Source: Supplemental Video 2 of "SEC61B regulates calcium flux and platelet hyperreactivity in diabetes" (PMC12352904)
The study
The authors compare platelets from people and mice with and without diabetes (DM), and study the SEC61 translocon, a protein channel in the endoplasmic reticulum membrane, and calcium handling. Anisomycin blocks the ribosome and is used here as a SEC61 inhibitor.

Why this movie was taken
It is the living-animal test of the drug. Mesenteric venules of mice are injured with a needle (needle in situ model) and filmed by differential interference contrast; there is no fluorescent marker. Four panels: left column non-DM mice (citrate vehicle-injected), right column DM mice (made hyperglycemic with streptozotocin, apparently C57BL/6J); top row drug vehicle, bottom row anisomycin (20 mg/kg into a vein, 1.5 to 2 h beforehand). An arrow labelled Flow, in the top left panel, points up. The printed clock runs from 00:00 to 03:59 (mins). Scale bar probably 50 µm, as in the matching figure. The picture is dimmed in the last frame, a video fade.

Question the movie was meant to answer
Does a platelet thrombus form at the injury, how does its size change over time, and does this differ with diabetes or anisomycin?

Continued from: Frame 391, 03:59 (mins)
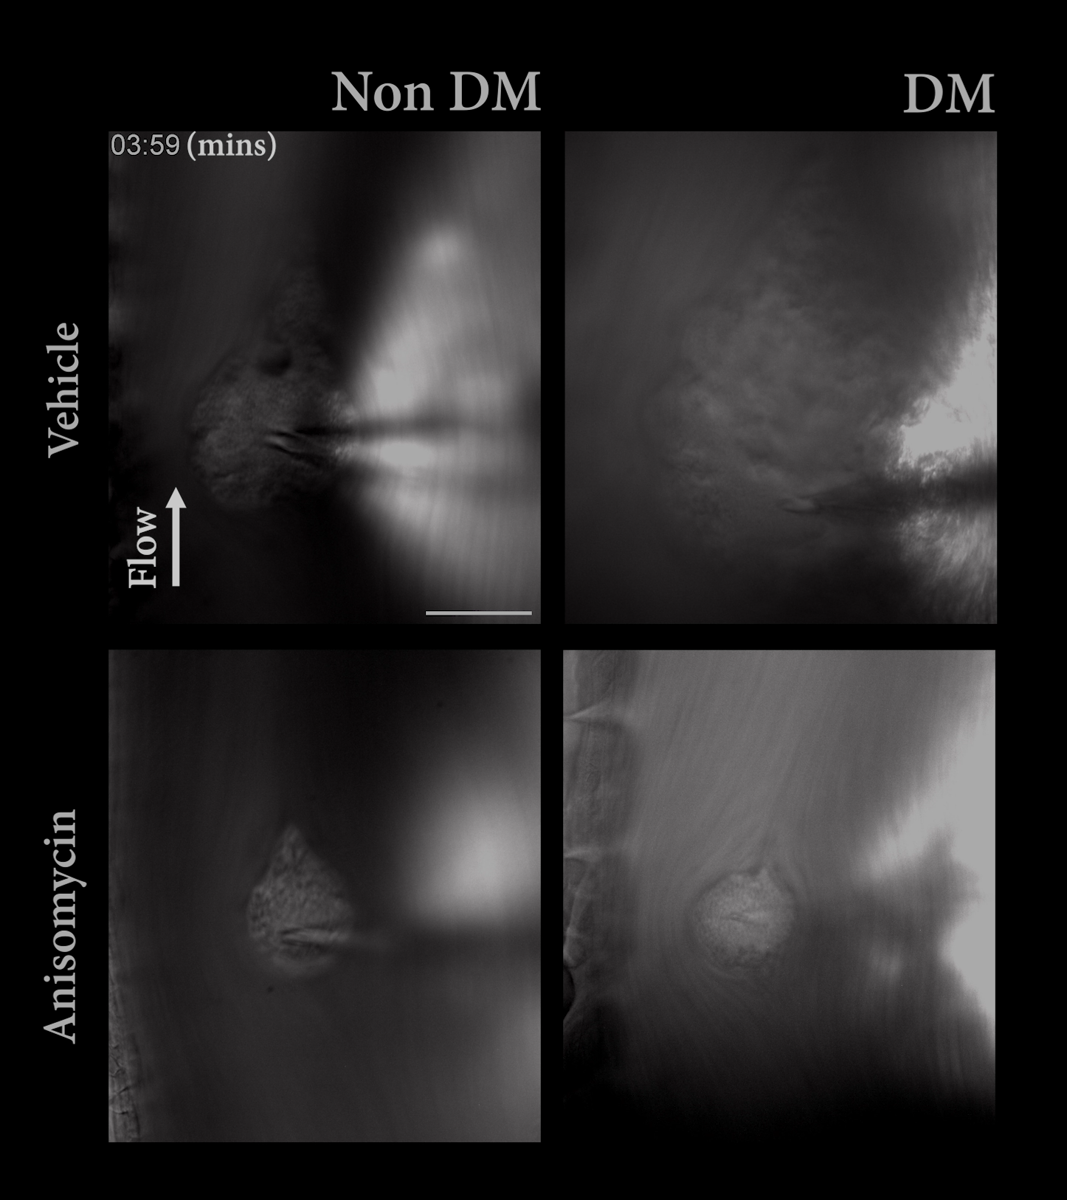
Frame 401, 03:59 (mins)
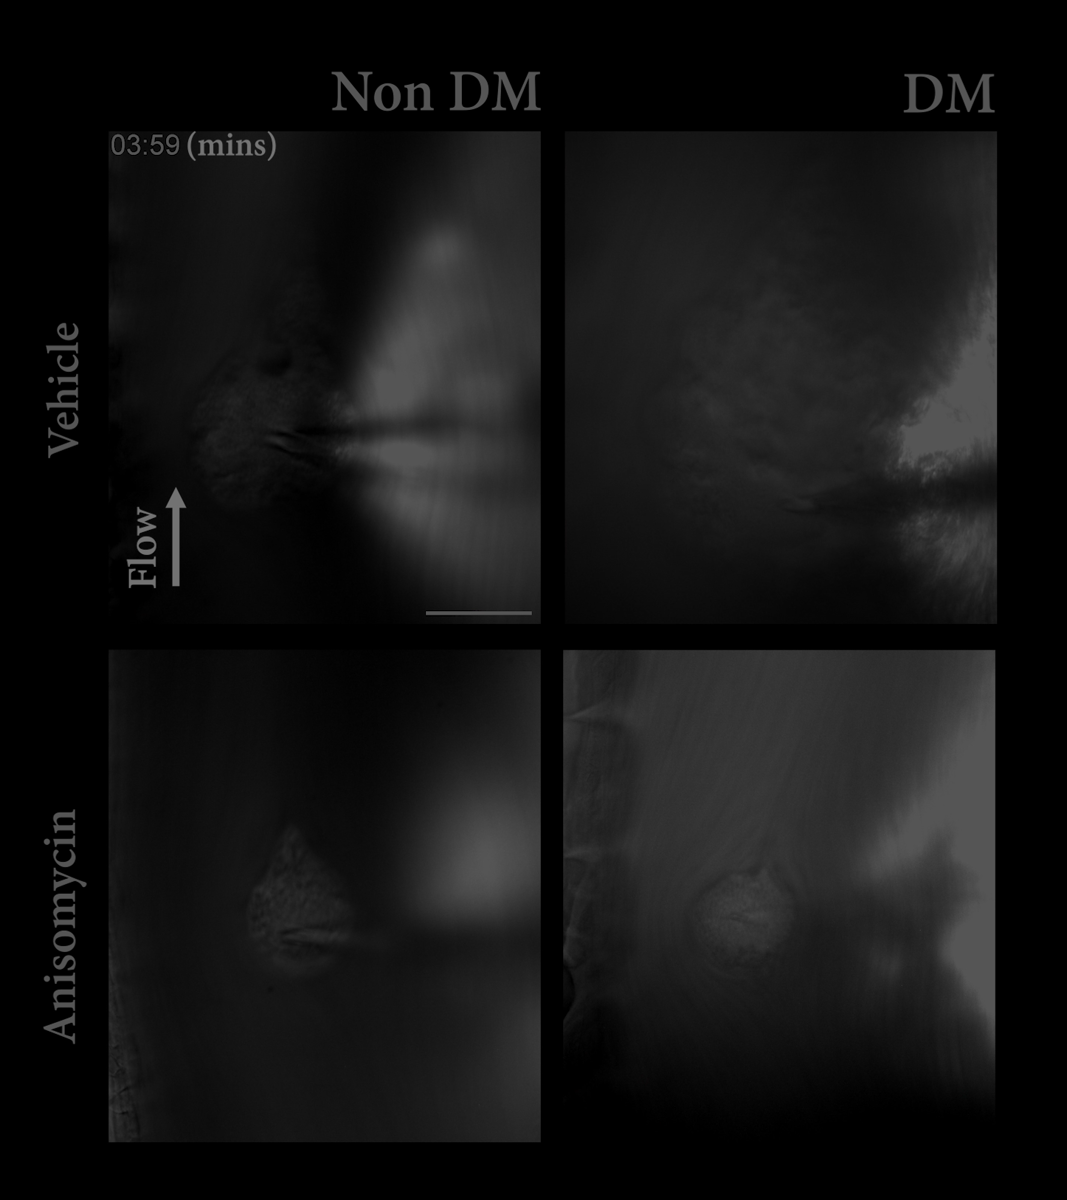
The platelets show nothing new: the same held view has dimmed further and the clock has not advanced, so this does not mean that platelets are detaching.

One point about the last real seconds deserves care. A steady outline, as in both non-DM thrombi, could mean that platelet gain and loss were balanced, or that integrin–fibrinogen bonds held the mass in place with little exchange. Unlabelled platelets cannot be followed singly here, so the movie does not separate these. The end state is unchanged: thrombi formed at every needle tip, and both treated ones finished smaller than their vehicle counterparts, with one vessel per condition.

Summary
Platelets held small deposits at all four needle tips by 0:00, then within 19 seconds built thrombi by capturing cells from flowing blood. In earlier work on this model, the tip's disturbance of flow, not the pierced wall, gathers barely activated platelets through αIIbβ3 (PMC5852038); neither activation nor calcium was measured here. Sizes below assume a 50 µm bar. Growth was fastest in the anisomycin-treated non-DM mouse, about 90 µm wide by 0:58 and near 9,000 µm² by 1:27, when the treated DM thrombus (about 4,000 µm²) matched the non-DM vehicle one. From about 1:36 the treated non-DM thrombus lost its outer layer, and by 2:25 both non-DM thrombi and the treated DM thrombus were smaller, probably by platelet loss with some packing. The DM vehicle thrombus kept extending. By 2:44 the treated DM thrombus was a knot on the needle tip with blood passing on both sides; it regrew to about 55 µm wide, then shrank again after 3:50. The non-DM vehicle thrombus regrew from 3:13. At 3:58 the widths were roughly 115 µm (DM vehicle), 70 to 75 µm (non-DM vehicle) and 50 µm or less (both treated). No venule was seen to occlude, and the last frames are a held, fading still.

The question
The movie answers this partly. Thrombi clearly form at every needle tip (0:00 to 0:58) and their size changes unevenly: growth, retreat in three venules (1:36 to 2:25), then regrowth in two. The DM vehicle thrombus ends about three times the area of the non-DM vehicle one, in line with the three- to four-fold increase reported before (PMC5852038), and both treated thrombi end smaller than their vehicle counterparts (3:58). That fits diabetes sustaining growth and anisomycin limiting it, but not blocking initiation. The study's flow-chamber movie points the same way: one anisomycin field starts like its control and ends with about a quarter of its platelet signal. The ranking depends on time, since the treated non-DM thrombus led until about 1:56 and the non-DM gap opened only after 3:13. One blurred DM vehicle view and one vessel per condition prevent a firm comparison, and SEC61 or calcium involvement is untested.

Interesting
1. The treated non-DM thrombus grew fastest, then lost about three quarters of its area (1:27, 3:58), with a pale tuft just beyond its tip at 3:23 that may be a fragment leaving. Outer-shell loss is usual in non-diabetic mice in this model, so the drug need not be the cause. The shrinkage is clear. Labelled platelets with an αIIbβ3-activation or calcium reporter, with and without a myosin inhibitor, could separate loss from contraction.

2. The non-DM vehicle thrombus shrank to a teardrop (2:25), then regrew on its flow-facing side (3:50, still present at 3:58). I am confident of the regrowth, not its trigger; a change in flow or in the exposed platelet surface are guesses. Tracking P-selectin and local flow speed would help. Round cells near the opposite wall (1:46, 2:44 to 3:13, 3:56) are probably rolling leukocytes; a leukocyte label would show whether they take part.

3. In the DM vehicle mouse, the thrombus developed folds and gaps as it lengthened (2:25, 3:58). This may be loose packing of barely activated platelets; blur keeps my confidence low. Confocal imaging of platelets and P-selectin, with dye penetration, could test it.

